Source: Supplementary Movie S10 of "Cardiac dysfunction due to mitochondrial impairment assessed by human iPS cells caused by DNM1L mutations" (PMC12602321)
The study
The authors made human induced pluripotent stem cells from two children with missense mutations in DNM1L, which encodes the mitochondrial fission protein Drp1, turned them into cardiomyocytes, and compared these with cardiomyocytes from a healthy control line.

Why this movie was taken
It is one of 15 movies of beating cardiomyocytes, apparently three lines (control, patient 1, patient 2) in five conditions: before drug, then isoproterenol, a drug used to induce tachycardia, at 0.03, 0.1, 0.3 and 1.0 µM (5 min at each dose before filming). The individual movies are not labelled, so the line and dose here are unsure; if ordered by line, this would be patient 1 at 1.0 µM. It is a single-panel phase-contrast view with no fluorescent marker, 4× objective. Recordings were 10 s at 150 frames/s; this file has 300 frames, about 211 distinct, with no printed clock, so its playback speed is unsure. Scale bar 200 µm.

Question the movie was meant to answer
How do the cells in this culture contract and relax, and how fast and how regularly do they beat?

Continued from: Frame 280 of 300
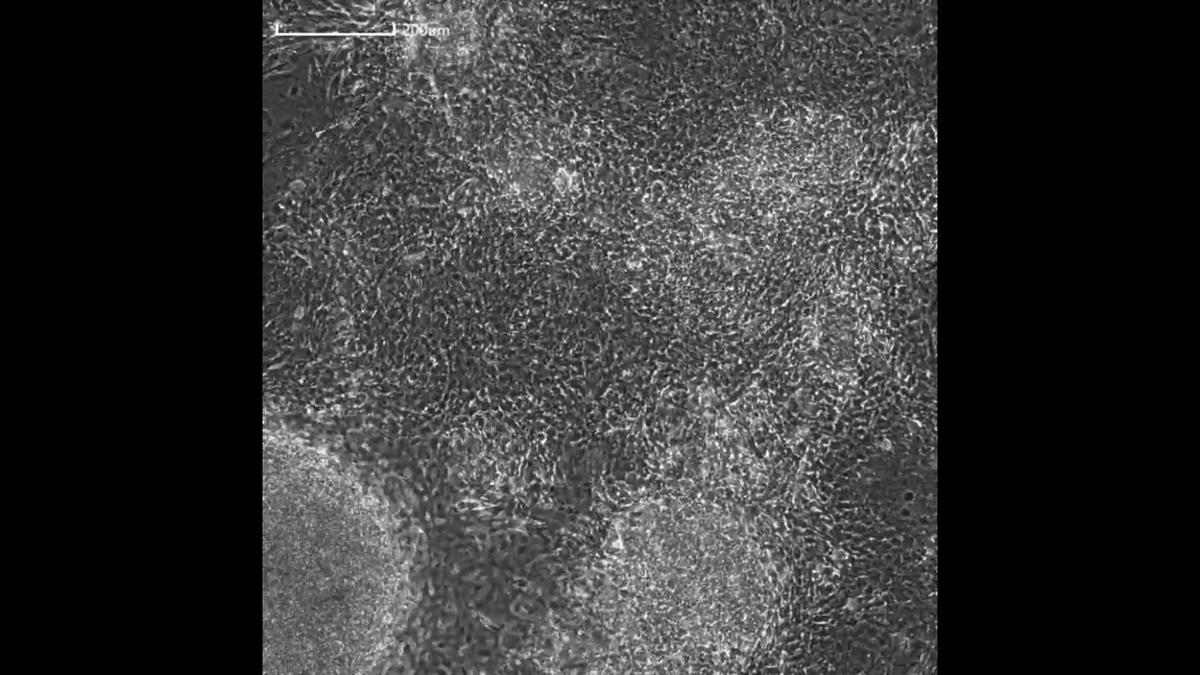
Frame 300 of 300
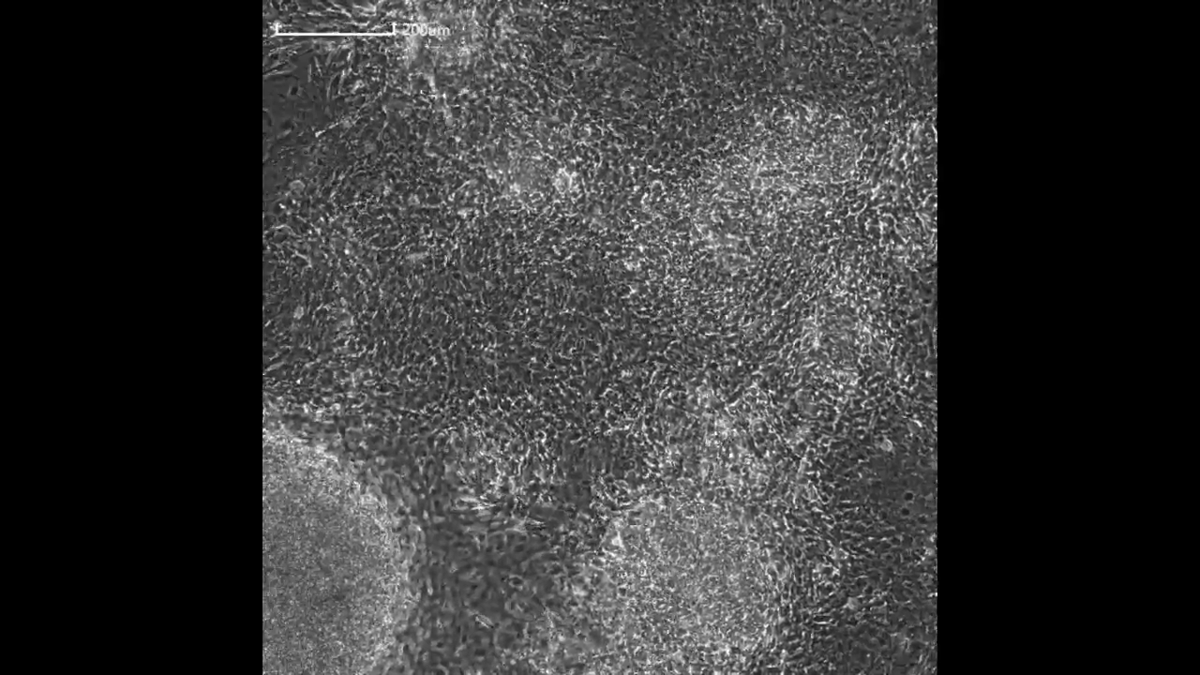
The cardiomyocytes finish one beat, rest, and are in the middle of another when the movie ends. The recoil under way at frame 280 is nearly complete by 283-284 and the sheet is still until frame 293. A new beat starts at 294: the flat cells are briefly tugged toward the mound, then swing about 10 µm toward the dome, reaching their peak near frame 299. At frame 300 they are still displaced, while the far side of the sheet has begun to relax.

The onset falls 23 frames after the last, within the usual interval, with the usual activation pattern and size. The movement involves most of the sheet, though the largest displacement stays in the gap beside the dome and the dome's core hardly moves.

Overall, this culture beats with a nearly constant stroke at about 80 per minute if playback is real time, relaxes fully between beats, and drops out once for about 1.4 s. Its mitochondria probably meet demand over these seconds. Whether Drp1 limits the isoproterenol response needs the matching pre-drug and control recordings.

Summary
This sheet of iPSC-derived cardiomyocytes beats on its own. In such cells, pacemaker-like depolarisation triggers calcium release and sarcomere shortening, then calcium removal lets the tissue recoil. Most of the sheet moves 2-5 µm on each beat; the flat cells between dome and mound move furthest, about 10 µm toward the dome, while the dome's core and the most distant cells move 1 µm or less.

Thirteen beats start near frames 3, 27, 48, 70, 93, 119, 141, 183, 206, 228, 250, 271 and 294. If the 300 frames span the 10 s recording, most intervals are 0.7-0.9 s. In the gap, most shortening takes 3-4 frames (about 0.1 s), most recoil 5-6 (just under 0.2 s), the whole displacement lasts 12-14 frames (0.4-0.5 s), and rest fills the remaining 0.3-0.4 s. Stroke size and resting shape stay nearly constant, without visible contracture or detachment.

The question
The movie answers the mechanical part well. The cells contract abruptly, recoil a little more slowly and regain their resting position before each next beat. The usual interval is 21-26 frames, typically 22, or about 82 beats per minute if playback is real time; including the pause, the average is about 74. The rhythm is mostly regular, but one interval of about 41 frames (1.4 s), from 142 to 183, interrupts it. Absolute rate depends on playback, and force is not measured.

Four companion movies (S6, S7, S9 and this one) show the same field, so they form one series. At the same assumed speed it beats about 29, 35, 86 and 82 times per minute. Another line's pair, S1 and S5, also share a field and beat about 49 and 120. If the movies run in dose order, this culture does speed up under isoproterenol but ends slower than that presumed control. Recoil in the gap also shortens, from about 7 frames in S6 to 5-6 here, as β-adrenergic signalling would predict. One culture per line cannot attribute any difference to Drp1.

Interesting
1. The tissue misses a contraction between frames 142 and 183. The pacemaker may have failed to reach threshold, or conduction or calcium release may have failed. I am confident of the mechanical pause, because no region shows a stroke, but unsure of its cause. The S9 movie of the same field has no such pause once its rhythm settles. Voltage and calcium imaging would separate these causes.

2. Two beats, at 119 and 183, have a different activation pattern. Movement leads from the upper and central sheet, and the gap cells go straight toward the dome, whereas in nearly all other beats they are first tugged about 2 µm toward the mound. The slow beats in S6 and S7 also lack the tug; the fast ones in S9 have it. A fast pacemaker site recruited by the drug, with a slower site taking over when it fails, would explain this. In isolated rat and human atria the leading pacemaker jumps between two regions as rate changes, including under isoproterenol (PMC7770336). I am confident of the two movement patterns, and only moderately of two sites; optical mapping at each dose would test it.

3. Movement is greatest beside the dome while the dome's core stays almost still. The gap cells may be dragged: the mound's flank stretches as tissue at the dome's rim is compressed, so the dome's rim may be the stronger puller. The core may be non-contractile, electrically uncoupled or simply stiff. The difference in movement is certain; optical mapping, troponin and connexin-43 staining, and traction measurements would distinguish these.

